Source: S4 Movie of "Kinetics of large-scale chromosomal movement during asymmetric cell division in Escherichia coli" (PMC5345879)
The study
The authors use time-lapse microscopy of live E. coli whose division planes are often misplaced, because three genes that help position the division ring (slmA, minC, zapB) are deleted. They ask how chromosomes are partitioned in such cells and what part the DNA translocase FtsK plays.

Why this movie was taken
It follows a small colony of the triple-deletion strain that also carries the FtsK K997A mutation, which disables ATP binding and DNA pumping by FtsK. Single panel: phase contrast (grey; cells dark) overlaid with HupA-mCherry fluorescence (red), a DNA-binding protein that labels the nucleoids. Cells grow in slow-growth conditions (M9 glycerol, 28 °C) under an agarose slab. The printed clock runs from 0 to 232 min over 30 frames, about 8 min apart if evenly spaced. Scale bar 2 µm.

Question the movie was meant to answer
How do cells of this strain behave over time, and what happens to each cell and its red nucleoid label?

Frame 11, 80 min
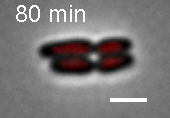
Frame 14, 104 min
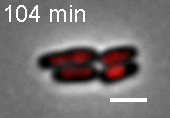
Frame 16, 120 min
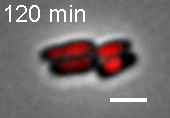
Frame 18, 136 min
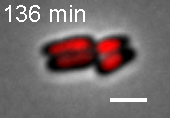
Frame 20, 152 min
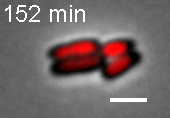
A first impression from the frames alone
HupA-mCherry rises strongly in each failing cell but not in the survivor. Seen: signal more than doubles in the lower short cell by 104 min, before that cell stops lengthening, and nearly doubles in the upper pair within 16 min of 104 min. The adjacent growing cell stays dim, so a lamp or display change cannot explain it. In slow-growing cells new synthesis alone is probably too slow. Inference: HupA could bind more, mCherry could mature or brighten as the cell interior changes, or concentration could rise as cytoplasm is lost. In the lower short cell the rise precedes arrest, so nucleoid label may be an early marker of failure.

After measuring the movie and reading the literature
Failing bacteria look brighter as they stop growing
In one small bacterial colony, three of four cells slowed or shrank and their DNA-protein label became brighter than in the one cell that kept growing, but much of the apparent jump may come from how the movie is displayed, from the nucleoid tightening and from lost dilution, and the cause was not tested.

What would decide the cause, raw 16-bit images with free mCherry, a second DNA label and a focus series, is not available. So this report establishes a contrast and its timing in three cells of one colony, and no mechanism.

Two just-dividing cells give four daughters. Three cease to grow normally: both upper cells shrink and the short lower one stops. Only one lyses visibly by the end. The longer lower cell elongates and divides.

The contrast is real in 3 of 3 failing cells against 1 survivor. Displayed peak label rises from 82 to 206 in the short cell (72-104 min) and from 90 and 118 to 146 and 222 in the upper pair (104-120 min), while the survivor stays at 68-107. Saturation starts later, and no global change fits.

The sizes are less secure. The background carries no red, so a display floor was subtracted. Allowing for it, the short cell's integrated gain falls from 2.4-fold to 1.5-1.8-fold, and at the best-fitting floor it does not exceed its earlier trend. The upper two still exceed theirs by 12-16%. The short cell's peak follows compaction: its nucleoid shortens from 19 to 13 pixels, then re-expands as the peak falls. Both upper cells lose 8-11% of phase area in the frame in which they brighten, and about 29% later.

My best account is continued label accumulation with lost dilution, plus compaction and clipping, at about 55%. Several measurements resist it: the upper pair's excess over trend; no area loss in the short cell; pre-event label rising faster than area in all four cells; and a survivor total probably inflated by glare, which weakens the near-equal gains. Extra HupA binding or a brighter fluorophore remains open.

Early warning is not shown in any of the three. The short cell's growth falls from 5.0 to 1.8% per frame as it brightens, though the survivor dips then too; the upper pair brightens and shrinks together. The one lysis does follow brightening by about 90 min. The other movies do not settle it: none clearly contains a failing cell, S2 is mixed and the S5 measurement failed.

The paper reports frequent lysis here and leaves its cause open. Fig 4, S5 Fig and the S5 Dataset text give daughter ratios or DNA amounts, which cannot show the rise. The nearest other paper opened, PMC3869158, follows osmotic lysis with loss of GFP. What is left as new is a small descriptive case.

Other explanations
1. True rise in HupA binding, or in mCherry maturation or brightness: about 25%. For: 2 of 3 cells (UL, UR) exceed trend within 16 min at floors 0, 30 and 60; LR also at 0 and 30. Against: no LR step at floor 60. Not excluded. 
2. Cell-specific focus, height or tilt: about 12%. For: LR tilts as it brightens and the neighbours move. Against: phase outlines stay sharp by eye. Not tested without a z-stack. 
3. Purely global lamp, exposure or display change: about 3%. Against: survivor at 68-107 while 3 neighbours rise; onsets differ (f12-14 and f15). 
4. Early marker of failure (compatible with 1 or with the best account): not shown in any of 3 cells. LR brightens while already slowing; UL and UR brighten and shrink in the same frame. For it: UL brightens about 90 min before visible lysis, and LR brightens before its full plateau. S2 neither refutes nor confirms: 2 of 4 brighter cells lengthen their nucleoids 1.7-1.9-fold over f34-48, but the other 2 do so only 1.1-1.4-fold, which fits an ordinary link between slow growth and brightness.

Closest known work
Nearest opened: PMC5345879 (source; same movie, lysis reported; label rise and contraction not reported in what I read) and PMC3869158 (opened, passages; single E. coli lysing after imposed hypo-osmotic shock, some losing GFP yet staying phase dark). PMC3869158 differs: imposed shock, signal loss not gain, no nucleoid protein. 
Abstracts only: PMC7298701 (quotes earlier reports of compacted stationary-phase nucleoids), PMC4488752 (drug-induced nucleoid compaction), PMC2377270 (GFP diluted by division, as dilution logic), PMC8372035 (beta-lactam lysis in single cells). 
Left as new: only the description, in three cells of one colony, of HupA-mCherry brightening with contraction (2 cells) or nucleoid compaction (1 cell) in FtsK K997A. Eight searches returned no such case; that is a limited search.

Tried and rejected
A global display change: rejected by the dim survivor. Watershed totals for UL and LL: dropped from f19, when they merge. Raw display fold changes: rejected as quantities. S5 small daughter: segmentation caught only about 5 px, discarded. S2 as a clean control: rejected, near saturation, possibly scaled differently, and mixed. S2 as a refutation of the marker idea, used in my first draft: withdrawn, because 2 of its 4 brighter cells lengthen little. First extrapolation script crashed and was rerun; a check uses rounded totals from a check.

